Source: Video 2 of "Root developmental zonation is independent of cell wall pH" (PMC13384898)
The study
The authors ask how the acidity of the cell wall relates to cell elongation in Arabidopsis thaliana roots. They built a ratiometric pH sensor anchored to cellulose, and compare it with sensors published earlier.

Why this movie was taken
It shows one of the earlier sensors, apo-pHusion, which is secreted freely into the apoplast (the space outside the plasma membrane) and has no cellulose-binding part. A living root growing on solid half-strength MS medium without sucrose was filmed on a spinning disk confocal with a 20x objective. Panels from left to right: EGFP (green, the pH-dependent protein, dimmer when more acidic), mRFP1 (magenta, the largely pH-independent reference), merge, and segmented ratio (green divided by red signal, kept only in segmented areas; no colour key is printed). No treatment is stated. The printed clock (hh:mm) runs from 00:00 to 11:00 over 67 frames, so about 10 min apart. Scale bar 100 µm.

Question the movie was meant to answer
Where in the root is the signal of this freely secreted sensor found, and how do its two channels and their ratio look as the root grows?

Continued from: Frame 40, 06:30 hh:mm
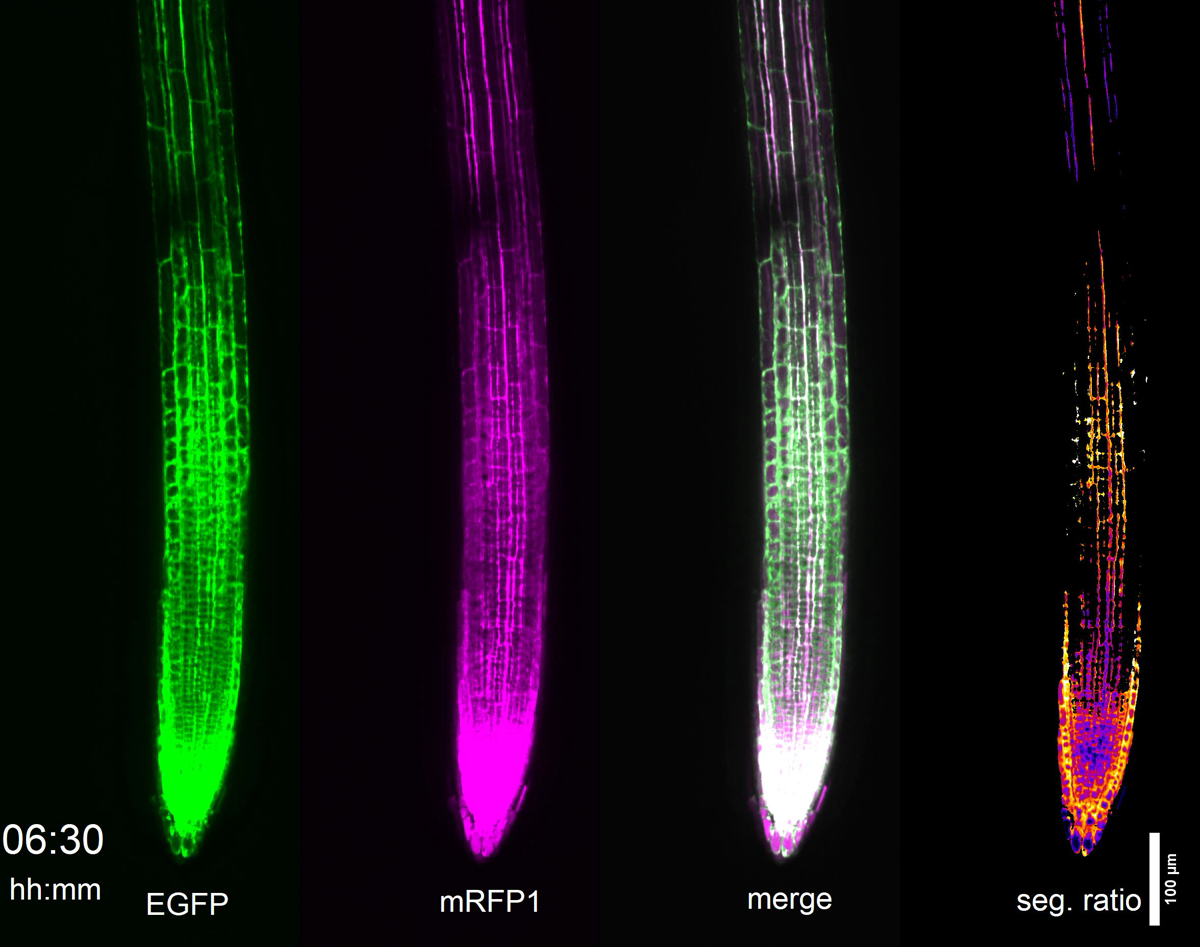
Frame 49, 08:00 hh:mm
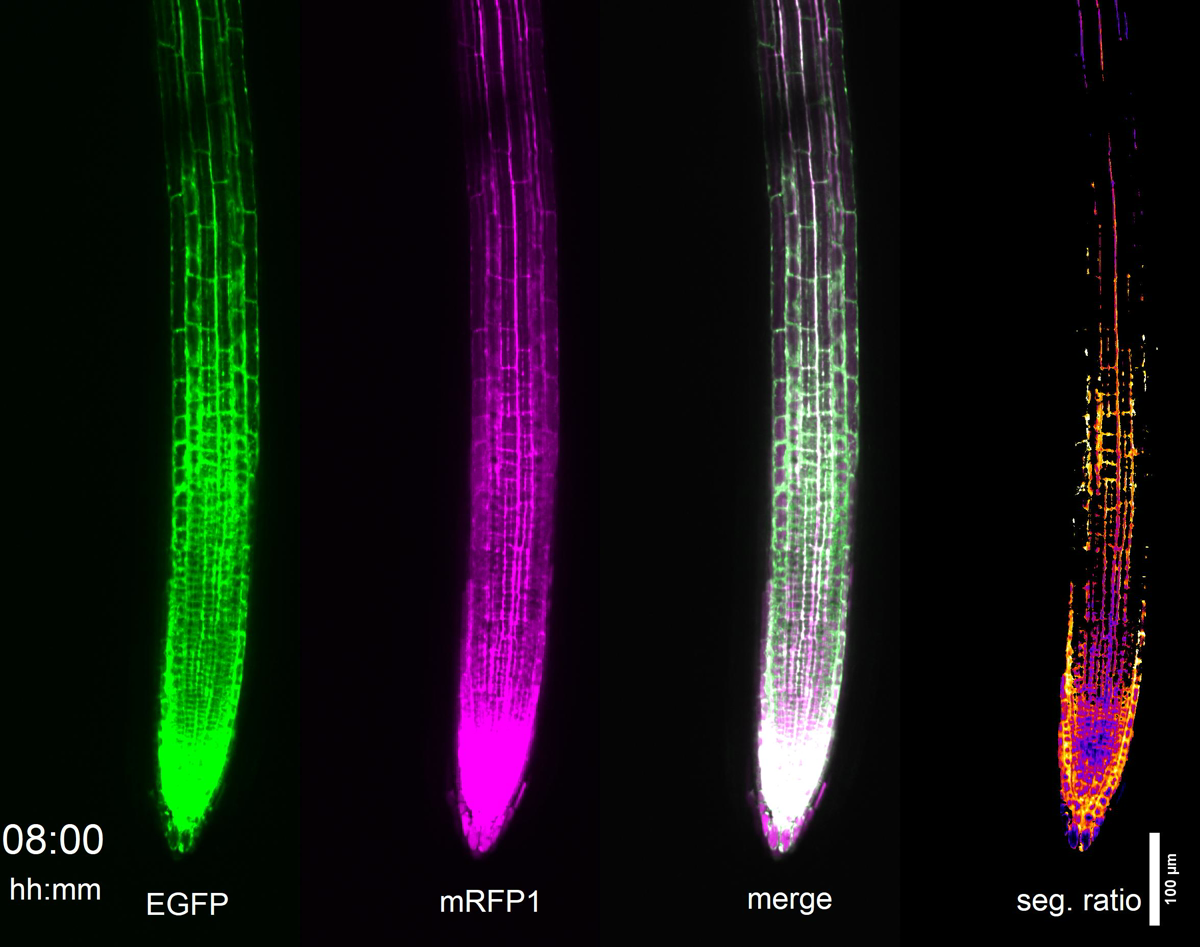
Elongating cells keep lengthening, but growth slows further. The shadow moves about 100 µm further from the tip in 90 minutes, or 1.1 µm per minute, against 1.3 in the last interval, and the oldest tissue in the field recedes at about 0.9 instead of 1.1 µm per minute. Two outer cross-walls move shootward by about 65 µm and 35–40 µm, so the cell between them lengthens from roughly 120 to 150 µm, while the upper edge of the lateral root cap hardly shifts. EGFP remains a thin outline around the large vacuole-like spaces, which keep an even mRFP1 signal, fitting expansion by water uptake.

The ladder of segmented cross-walls in early-elongating inner cells, already forming at 06:30, is now fuller and sits at the EGFP-rich end of the ratio. Cytoplasm flanking these short cells probably contributes, so this need not mean less acidic walls. Further shootward, the central strand shifts again toward the tip-core colours. That repeats the trend seen before the shadow crossed, and either wall acidification or a changed share of intracellular sensor could cause it. The tip's core–flank contrast persists, while the terminal cap cells now have about half the EGFP they had at the start.

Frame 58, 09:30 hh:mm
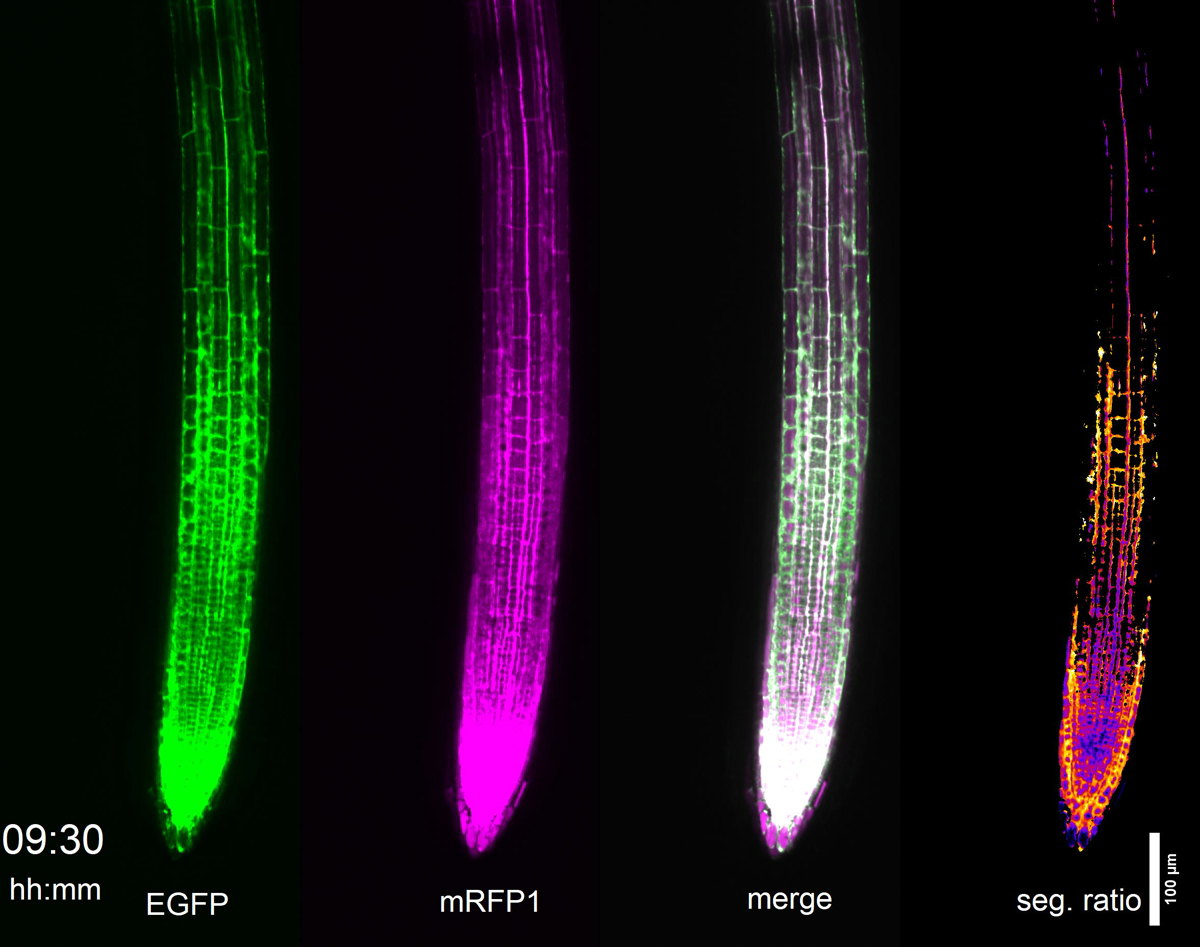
Cells keep elongating, but the root slows a little more. The outer cell followed earlier lengthens from about 150 to 170 µm in 90 minutes: its shootward cross-wall moves about 70 µm away from the tip and its rootward one only about 45 µm. Inner cross-walls closer to the meristem also look more widely spaced, so several tissue layers stretch together, as cells joined by shared walls must. The shadow retreats another 80 µm or so, about 0.9 µm per minute against 1.1 before, and is now leaving the field.

As outer cells lengthen, EGFP fades to thin outlines, fitting cytoplasm spread ever thinner around growing vacuoles, while diffuse mRFP1 persists inside them. Recovered inner walls now link the meristem to the EGFP-rich ladder of cross-walls in the ratio map. Shootward of that, the central strand shifts further toward the tip-core colours, meaning less EGFP relative to mRFP1. The shift again accompanies elongation, but thinning cytoplasm and vacuolar mRFP1 beside the wall remain as plausible as wall acidification. The tip's core–flank contrast persists, but the terminal cap cells dim further in EGFP and only slightly in mRFP1.

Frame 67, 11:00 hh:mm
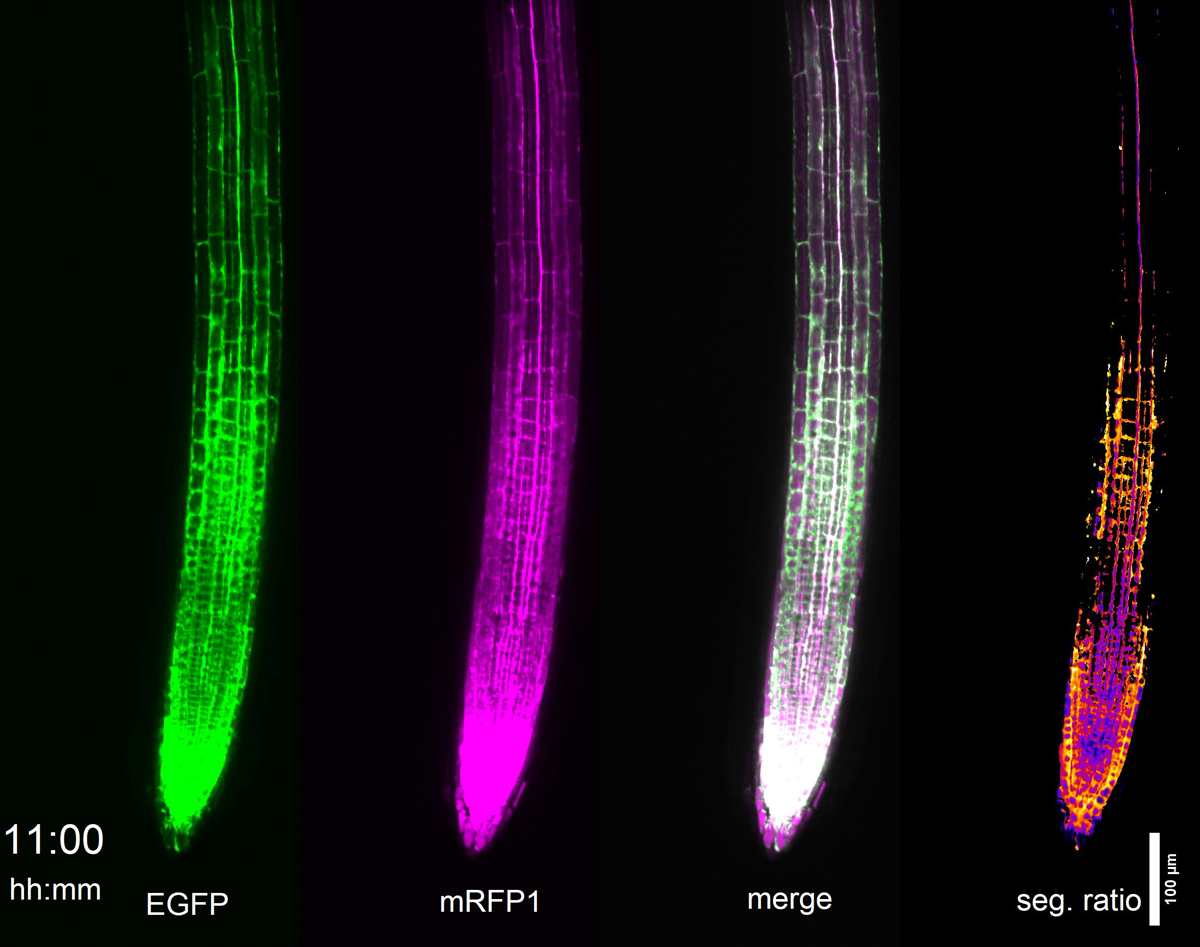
The root is still elongating, and the outer cell followed earlier is nearing the end of its growth. It lengthens by only about 15 µm, to roughly 185 µm, after gains of roughly 30 and 20 µm in the two intervals before. Tissue beyond about 750 µm from the tip now recedes at an almost uniform 0.7 µm per minute, so little stretching remains there; at the start, speed was still rising past that point. The growth zone therefore ends nearer the tip, and most extension comes from the younger cells behind this one.

The EGFP-rich ladder of segmented cross-walls stays near the meristem while cells move through it. The high ratio therefore marks a developmental stage, probably one with dense, sensor-rich cytoplasm, rather than fixed walls.

The shadow has left the field, and the central strand is segmented to its edge, still lower in EGFP relative to mRFP1 than the ladder. Over eleven hours the freely secreted sensor stays along walls and within cells, with mRFP1 building up in vacuole-like spaces of young outer cells. The tip's core–flank contrast persists, but the terminal cap cells have lost over half their EGFP and little mRFP1. The ratio cannot isolate wall pH from such changes in where sensor lies.

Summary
The root grows because meristem cells, made behind the cap, enter a zone where vacuoles enlarge and turgor stretches loosened walls. Acid growth is a known model for that loosening, though wall pH and elongation correlated clearly only in the epidermis in another Arabidopsis root study (PMC12290282); no pH manipulation here tests it. Throughout 00:00–11:00, meristem cross-walls keep nearly constant spacing from the tip while older cells move shootward. EGFP goes from filling young cells to a thin rim around large, vacuole-like spaces that keep mRFP1. One outer cell lengthened from about 120 to 185 µm between 06:30 and 11:00, with shrinking gains.

Growth slowed from the start. A dark band moved from the cap (00:30) through the meristem (02:00) and elongation zone (05:00), leaving by 11:00. Cells recovered both signals behind it, so it is most likely a fixed obstruction. If so, the root grew at about 2.6 µm per minute until 02:00, 1.7 until 05:00, then 1.3, 1.1 and 0.9. Independently, the oldest tissue in the field receded from the tip at about 2 µm per minute at first and 0.7 at the end, and stretching ended nearer the tip.

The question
Apo-pHusion signal lies along walls, most clearly inner longitudinal walls, but also apparently inside cells. EGFP marks grainy cytoplasm of outer cells, probably sensor in the secretory pathway. mRFP1 favours inner walls and also fills vacuole-like spaces, where it roughly doubled in young outer cells while EGFP did not rise. In Arabidopsis roots another tagged protein shows in vacuoles with an acid-tolerant label but not with GFP, which acid quenches (PMC12583038). Both channels are brightest, near saturation, in the cap and distal meristem. At 05:00, 08:00 and 11:00 the segmented ratio retains the tip, inner walls and young cross-walls but loses much outer tissue. EGFP relative to mRFP1 is lower in the tip core than its flanks, lower in the older central strand than in the young cross-wall ladder, and falls steadily in the terminal cap cells. Without a colour key or compartment markers, these patterns cannot be converted to wall pH.

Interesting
1. Terminal cap cells lost over half their EGFP from 00:00 to 11:00 while mRFP1 changed little, and some cap-edge cells show mainly mRFP1 from the start. The pattern is fairly certain, the cause is not: acidifying contents, EGFP breakdown in vacuoles, or bleaching without new sensor. Propidium iodide, a vacuole marker, concanamycin A and a no-laser interval would separate these.

2. Neighbouring inner files differ in ratio at 05:00, and the central strand loses EGFP relative to mRFP1 as it ages. File-specific wall acidification is possible, but so is overlapping cytoplasm or vacuolar mRFP1. Confidence in a pH difference is low. The tip's core–flank contrast has the same direction with the cellulose-anchored sensor in Supplementary Video 1, so part of it may be real. Plasmolysis, a plasma-membrane marker, in situ calibration and H⁺-ATPase mutants could test both.

3. Growth slows about threefold. The root in Supplementary Video 1 also slows, from about 1.8 to 0.7 µm per minute over the same eleven hours, so illumination or mounting is a likelier cause than this sensor. Confidence in slowing is high, in its cause low. Replicate roots under lower light, and unimaged roots on the same plates, would test it.

